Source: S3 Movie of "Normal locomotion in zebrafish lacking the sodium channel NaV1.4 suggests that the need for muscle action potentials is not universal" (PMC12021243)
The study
The authors used CRISPR-Cas9 to knock out scn4aa and scn4ab, the two zebrafish genes that together encode the muscle sodium channel NaV1.4. They compare the double knockout with wild-type fish in behaviour, electrophysiology, calcium imaging and simulation, to test what muscle action potentials contribute to movement.

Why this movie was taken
It is the wild-type reference for an escape test under heavier load. A 4-dpf wild-type embryo is in 2% (w/v) methylcellulose, a viscous solution in which escape needs more power than in water. The tail is pinched with forceps to elicit a response. Single panel, greyscale, through a stereomicroscope, with no fluorescent marker. The methods give high-speed recording at 1,000 frames per second; the file has 403 frames, but no clock is printed and it is unsure that every recorded frame was kept. No scale bar is shown. The authors measure the angle of a line from the swim bladder to the midpoint between the eyes.

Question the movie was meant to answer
How does a wild-type embryo move after a tail pinch in viscous medium, and how far and how fast does it turn?

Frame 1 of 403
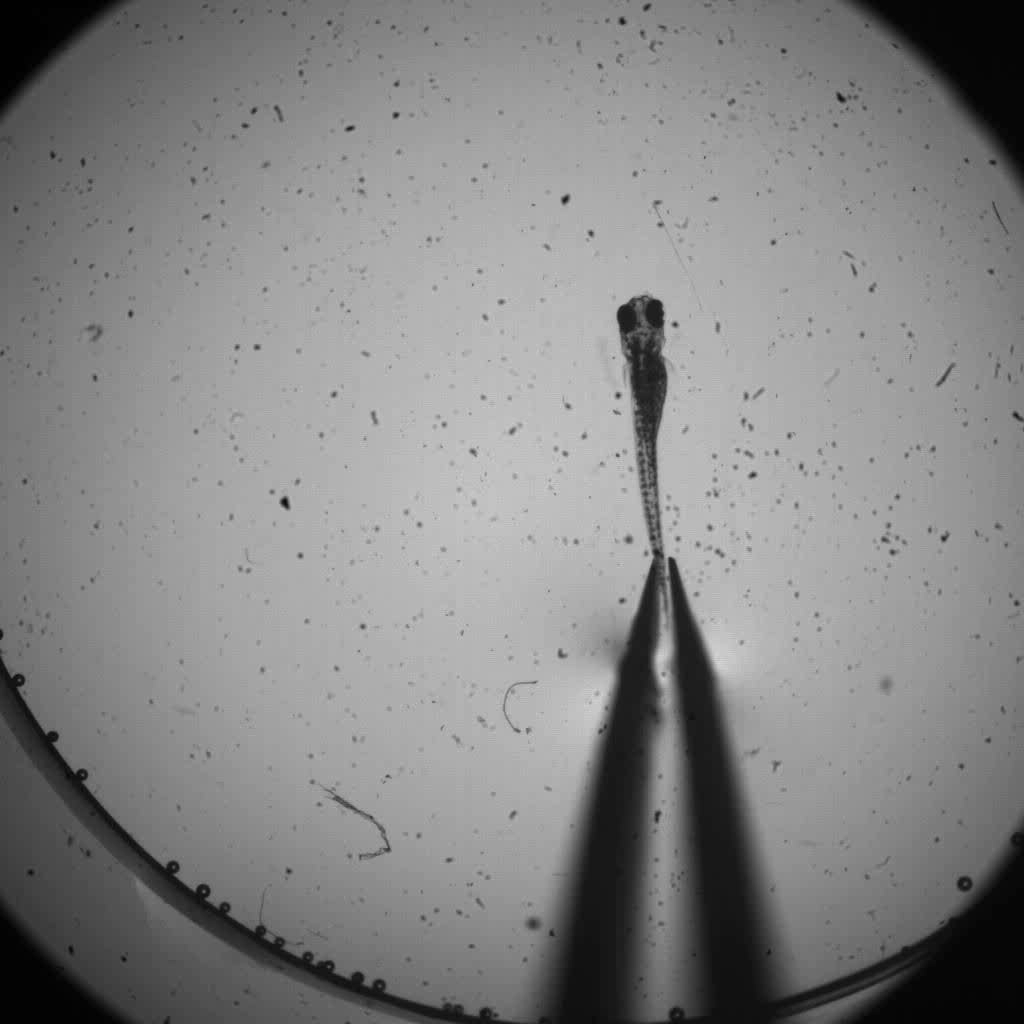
The animal is a 4-dpf wild-type zebrafish, whose trunk and tail are driven by segmented blocks of muscle on either side of the notochord. In zebrafish generally, touch to the tail excites somatosensory neurons in the spinal cord, which recruit hindbrain escape neurons such as the Mauthner cell and local spinal circuits. Motor neurons on one side then fire while the other side is inhibited, and acetylcholine depolarises the muscle fibres. In the usual scheme, NaV1.4 turns that depolarisation into an action potential, which triggers calcium release through DHPR and RyR1, and the fibres shorten together to bend the body. Zebrafish fast fibres carry many endplates, however, and in another study adults lacking both scn4a genes swam and escaped normally (PMC12604801), so endplate depolarisation alone may be enough. Methylcellulose raises the drag on each bend, so this fish sets the wild-type reference under load. The movie shows movement only; it does not report spikes or calcium.

The fish is at rest, apparently before the response. Its head and trunk lie almost in line, with only a shallow curve toward the tail, so neither flank is strongly contracted. The forceps tips straddle the tail but are still open, with a gap on one side, so the pinch probably has not been delivered, though light contact with the other tip is possible. The present swim-bladder-to-eyes line is the baseline for measuring the turn.

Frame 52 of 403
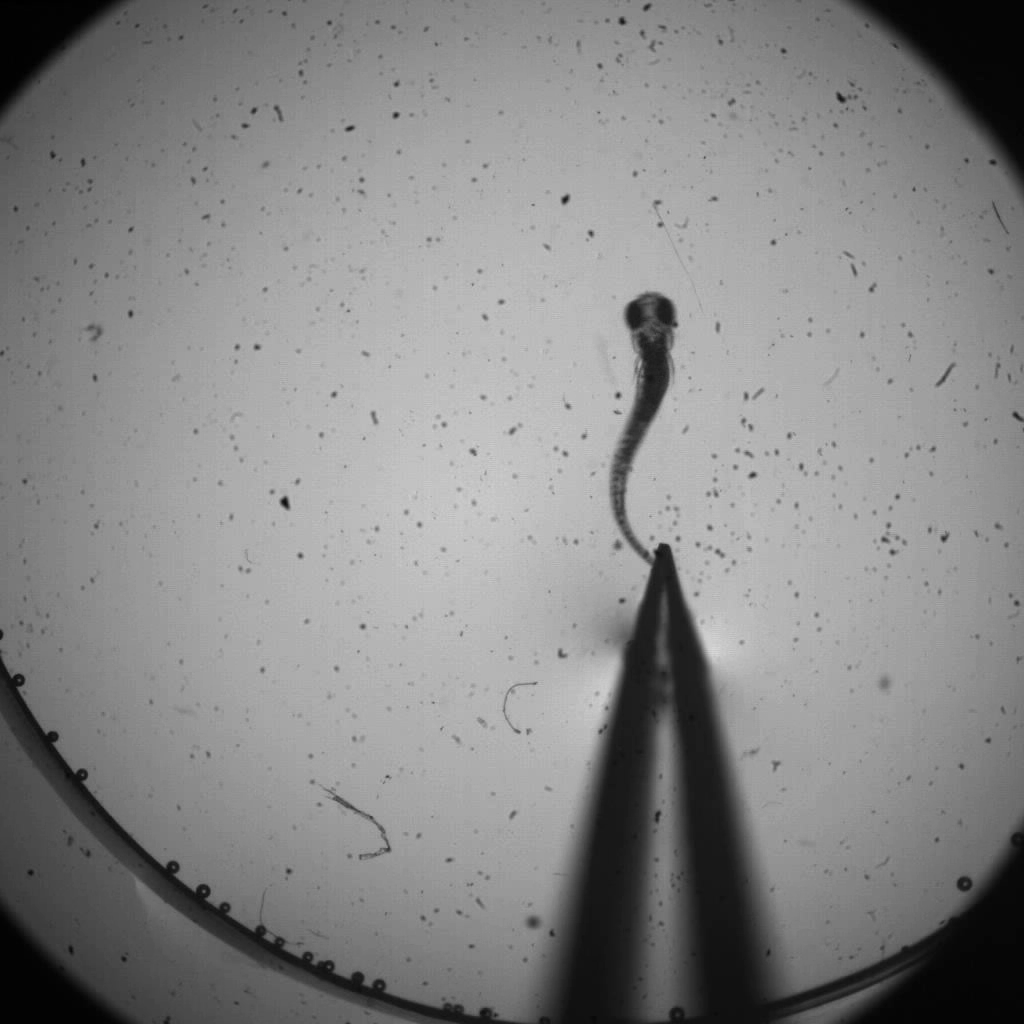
The pinch has set off a fast, alternating escape response. The forceps close gradually on a straight, quiet fish and are shut by about frame 20. The head starts to turn at 21–22, within a few milliseconds of full closure, although lighter contact may have begun earlier. The swim-bladder-to-eyes line then swings about 27° to one side by frame 27, 29° to the other by 35 and 37° back to the first by 46, and it is crossing its starting line again now. Each trunk bend reappears nearer the tail about eight frames later, so contraction is passing down the myotomes, probably through sequential spinal motor drive with left-right inhibition.

A full cycle takes about 19 ms (frames 27 to 46). The lamp's steady 120 Hz flicker fits 1,000 frames per second with none dropped, so one frame is 1 ms. Such quick reversals require the force in each flank to rise and fall within one cycle. Brief NaV1.4 spikes could do this, but so could short endplate potentials, and the movie reports neither. The tail is still gripped, so the fish is undulating against an anchor and has not yet escaped or made a sustained turn.

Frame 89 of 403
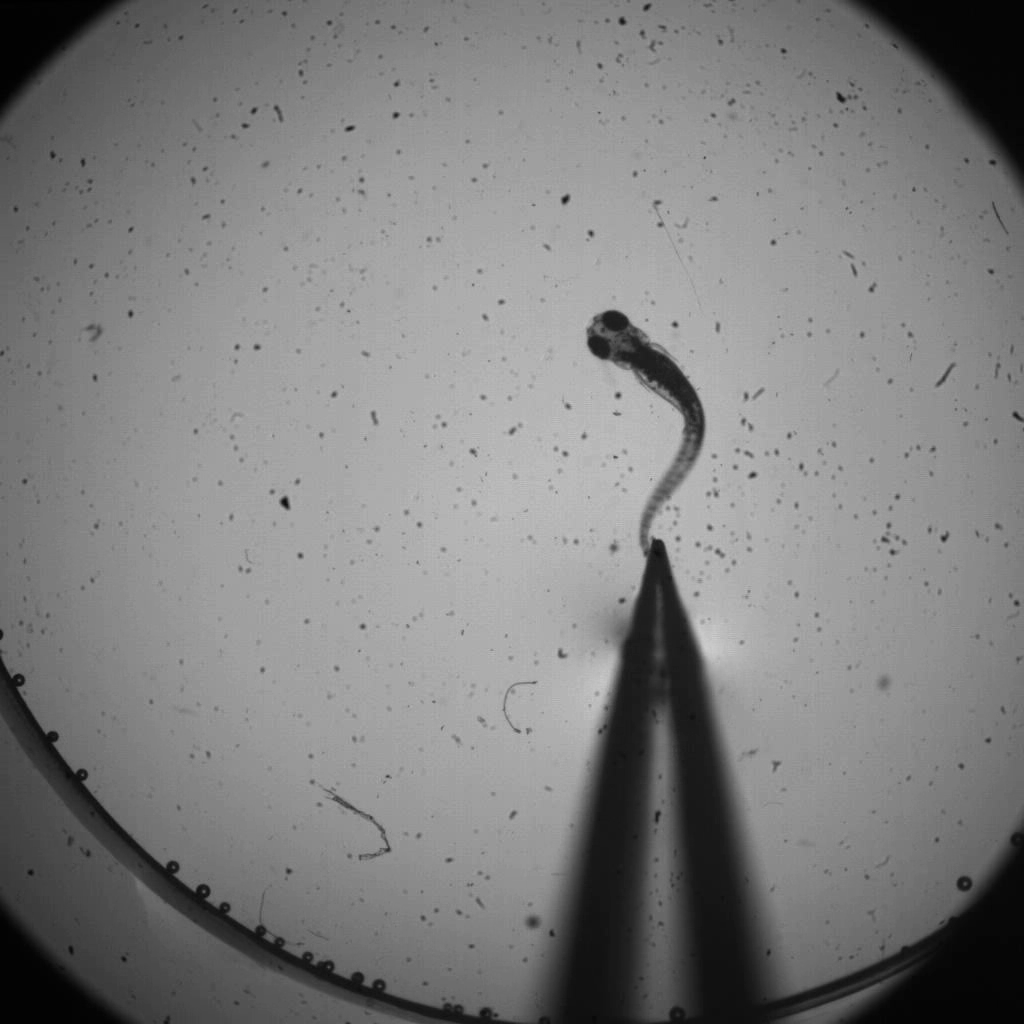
The spinal circuit keeps driving alternating swimming strokes against the grip, but the rhythm is slowing. The swim-bladder-to-eyes line reaches about 44° on one side at frame 59, 40° on the other at 73 and 48° on the first side again now, while each trunk bend travels tailward. Opposite flanks are therefore probably contracting in turn along the myotomes, although passive drag on the tail could add to the lag.

Peaks on one side at frames 27, 46 and 73 give successive cycles of about 19 and 27 ms, and peaks on the other side at 35, 59 and 88 give about 24 and 29 ms. The rhythm has thus fallen from roughly 50 to 35 Hz. Each swing is at least as wide as the last, growing from about 56° to nearly 90° and peaking near 10° per ms, so the muscle has not visibly weakened under the viscous load. Wider bends, the anchored tail or a change in spinal drive could each lengthen the cycle.

The tail remains held, so these swings are reversible undulations rather than a completed escape turn.

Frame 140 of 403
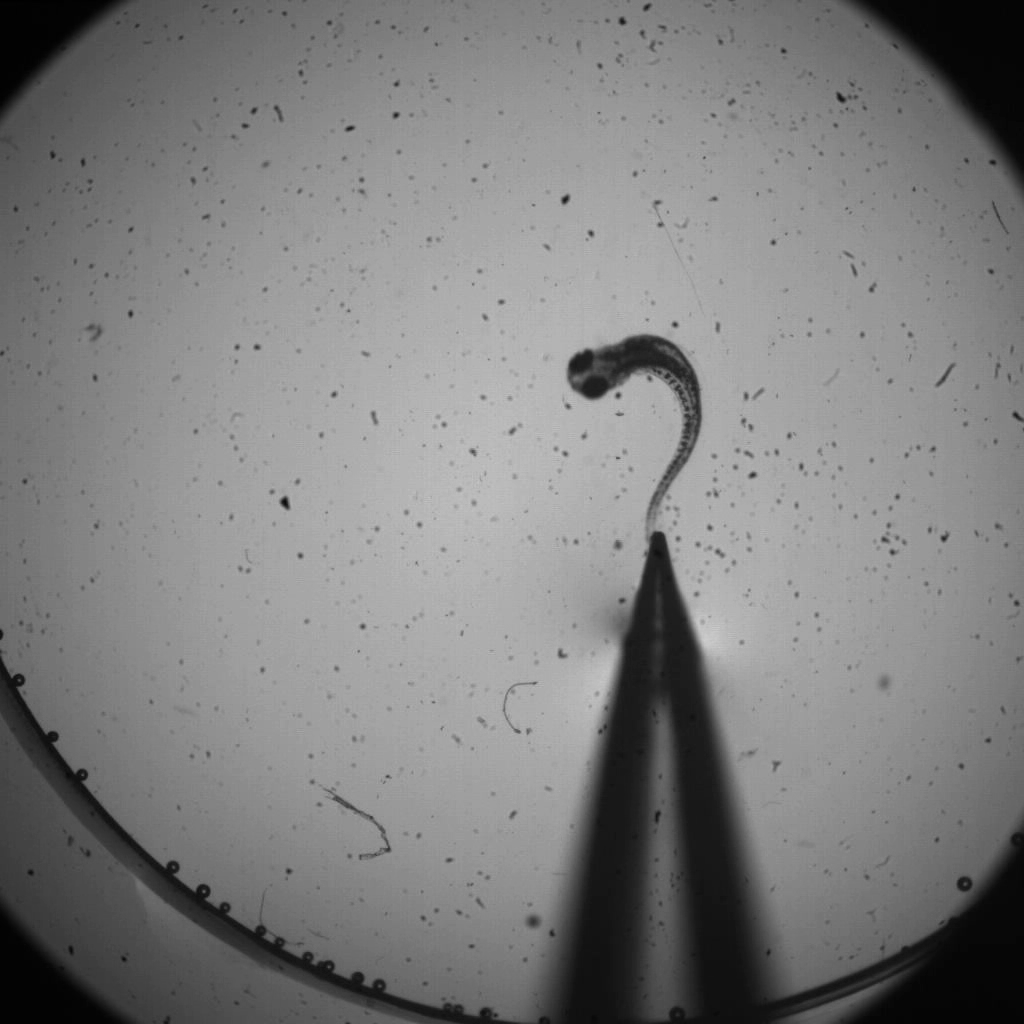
The fish has gone from side-to-side strokes to a deep bend on one side, and it rolls about its long axis as it struggles against the grip. The trunk nearly straightens by frame 106. The head then swings around until the swim-bladder-to-eyes line lies about 88° from its starting axis at 121, eases to about 68° at 130 and reaches roughly 105° now, about twice the tilt at frame 89. The head does not cross to the other side in this interval, so the drive to the two flanks is probably asymmetric.

The body shows its flank at frames 97–109 and again at 131, with both eyes visible between and after. That rhythm is close to the stroke cycle, so the roll probably comes from strokes twisting a body anchored at the tail. Some bending must therefore leave the image plane, and the measured angle cannot be read simply as muscle shortening.

Such deep bending shows that wild-type muscle still generates substantial force in methylcellulose. It is also working the tail loose: more of the tail shows beyond the tips by about 120, and its end now lies alongside them, so the grip is weak at most.

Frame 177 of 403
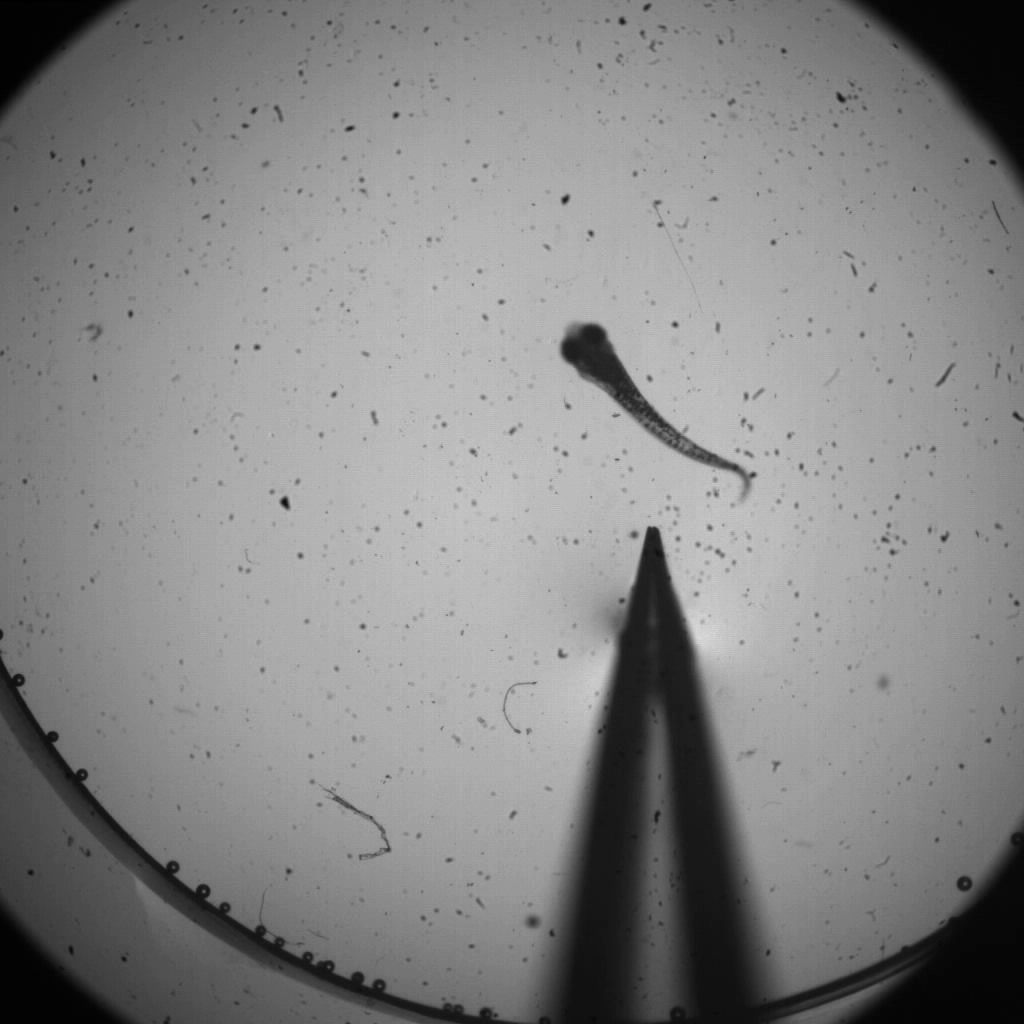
The fish has pulled its tail out of the forceps and is swimming free. The tail end slides along the closed tips until about frame 143 and is clear by 145–146, though it sweeps past them again near 152. Because the tips never open, the fish's own thrust probably freed it.

The deep bend peaks at about 110° near frame 143, just as the tail comes loose. The bend then passes tailward, reaching mid-body by 152, the tail by 159–165 and only the tail tip by 177. Contraction is therefore probably still sweeping along the myotomes, although passive bending adds to the wave. As the trunk unbends, the head swings back about 80° between 145 and 157, at up to 9–10° per ms, and now lies about 35–40° from its starting axis. The deep bend was therefore not a lasting turn, and the head has advanced little.

The flank shows from about 156 to 171 and the fish rolls back by 177, so angles in between are approximate. Rolling after release means that anchoring cannot be its only cause, as I suggested earlier; loss of balance or uneven muscle drive could contribute.

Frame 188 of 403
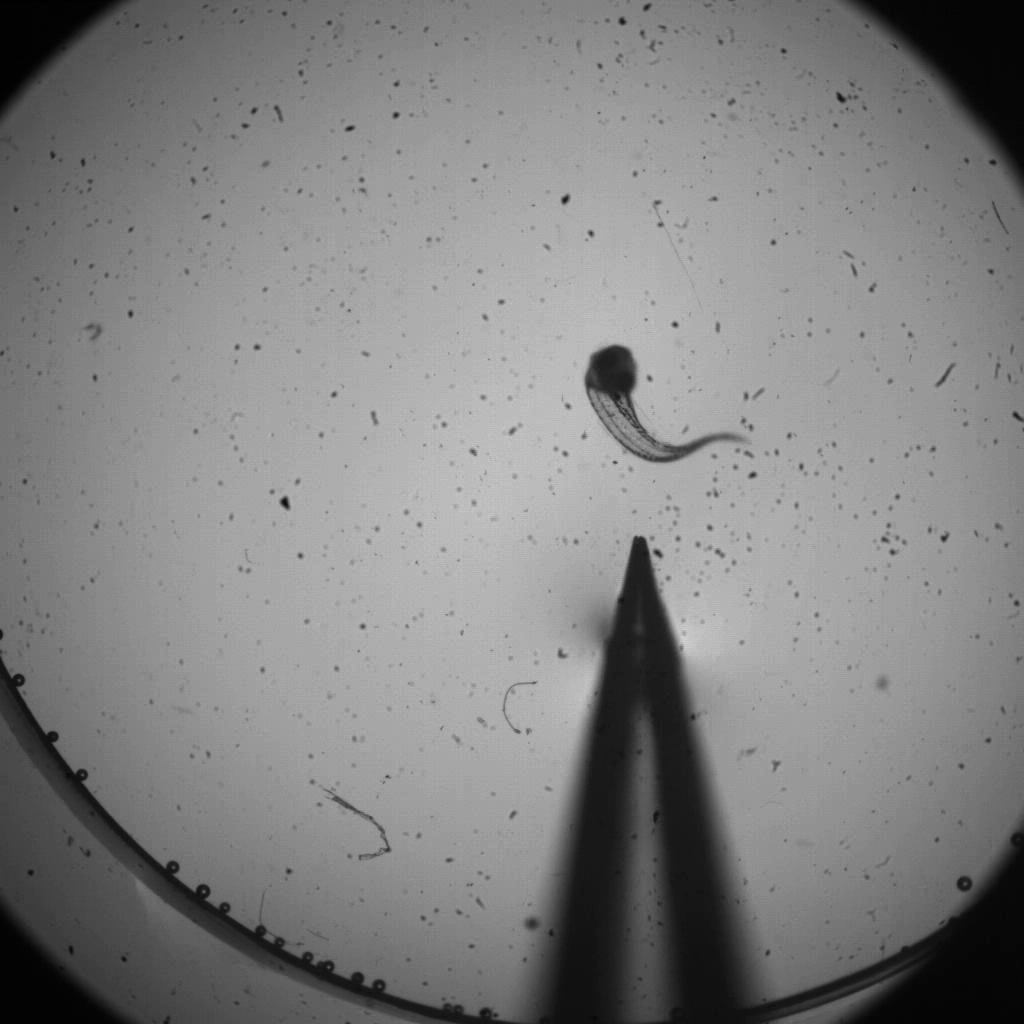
The freed fish bends again, but much of this stroke leaves the viewing plane. The trunk, only gently curved at frame 177, curls steadily into a deep C while the earlier bend fades at the tail tip, giving the body an S shape. Such opposite curves fit a wave of contraction passing down the myotomes, with methylcellulose drag probably adding to the tail's lag.

The fish is rolling again: its flank is in view, the eyes merge into one compact dark outline, and the visible body shrinks to roughly 70% of its full length. Ordinary lateral contraction in a fish lying on its side would raise or lower the head and shorten its image in this way, while the C seen in the image may include dorsoventral flexion. The bend therefore cannot be assigned to one flank.

The swim-bladder-to-eyes line rotates by roughly 30–35°, back close to its starting axis, but with the head pitched out of plane this is not a reliable turning rate. The head recoils toward the tail rather than advancing, so this stroke has not yet produced net escape. Bending this deeply again after release shows that wild-type muscle can still work against the viscous load.

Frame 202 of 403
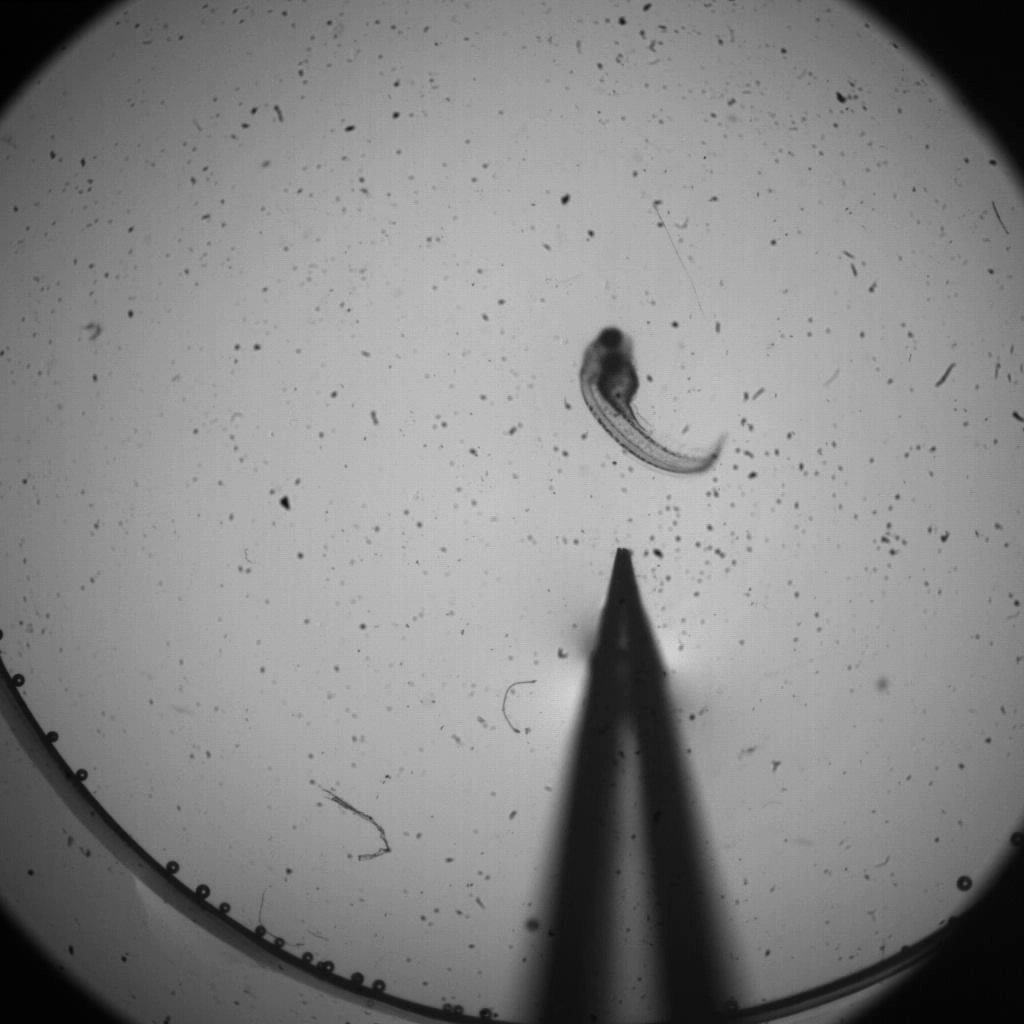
The wave of bending is now running off the tail, as contraction probably passes to the rear myotomes while the front fibres relax. The opposite curve at the tail tip shrinks and is gone by about frame 200, turning the S into a single C, and the tightest bend moves from mid-body to near the tail tip as the trunk opens. Drag in methylcellulose and the passive, flexible tail probably contribute to the delay. The flank stays in view with the belly on the inside of the curve, so dorsoventral flexion and twisting may be mixed with lateral bending.

The visible body is shortest near 195, about 60% of its full length, and lengthens by 202 as the compact head outline separates into eye and yolk. Much of the head's forward movement is therefore probably the pitched head levelling out, and propulsion is small. The head now points within about 10° of its starting axis, so no lasting turn has appeared.

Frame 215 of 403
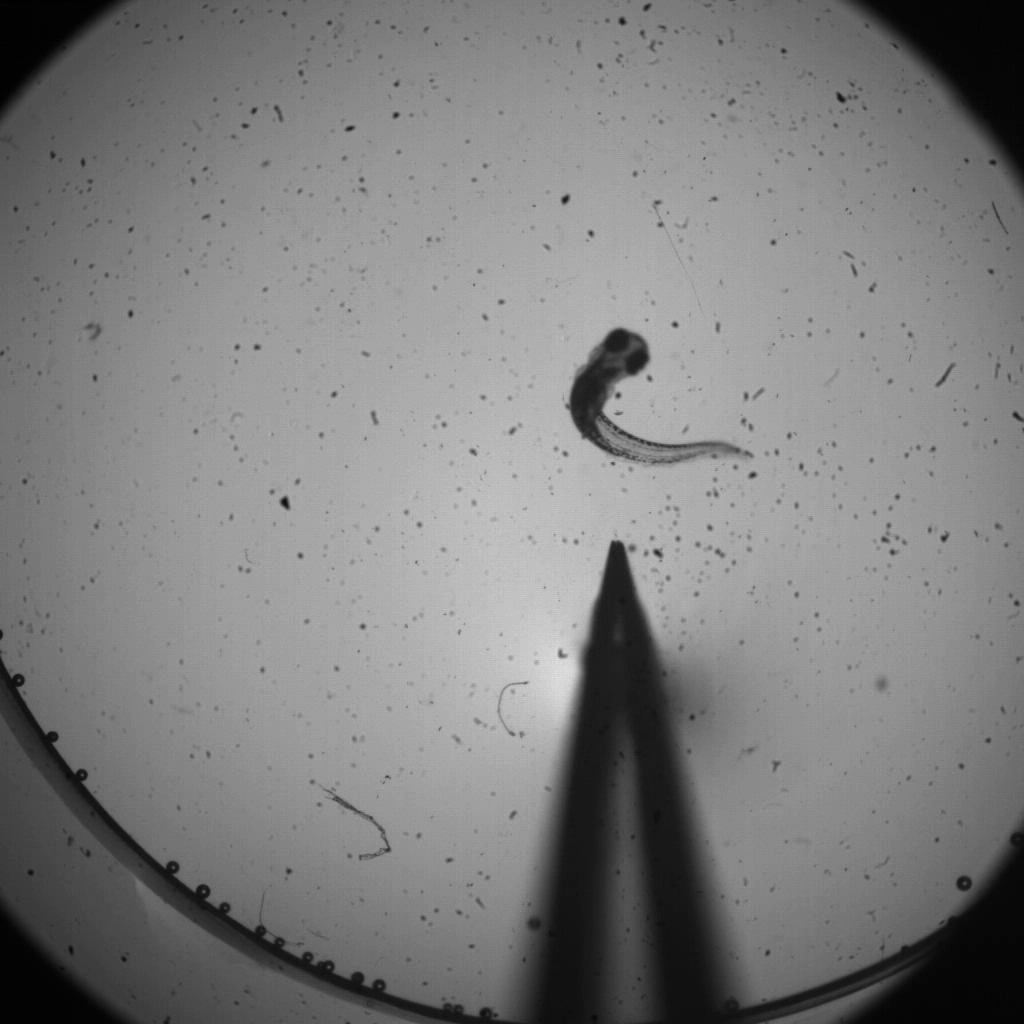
The fish has begun another power stroke, with contraction probably restarting in the front myotomes while the previous bend finishes at the tail. The trunk opens and the tail tip uncurls by frame 206, then a new bend forms just behind the head and tightens through 215. The tail tip now trails in a slight opposite curve, probably mostly from drag in the methylcellulose. Passive recoil may help the trunk reopen between the two bends.

The swim-bladder-to-eyes line rotates by about 30° after frame 209, averaging 5° and peaking near 7° per ms. Both eyes stay visible, making this estimate firmer than those made while the flank was in view, but the head recoils slightly and the fish gains little distance.

The head rolls level as the tail turns its flank into view, so the body is twisting along its length. The head turns toward the same side as in the previous bend without first crossing to the other, so this is not simple left-right alternation.

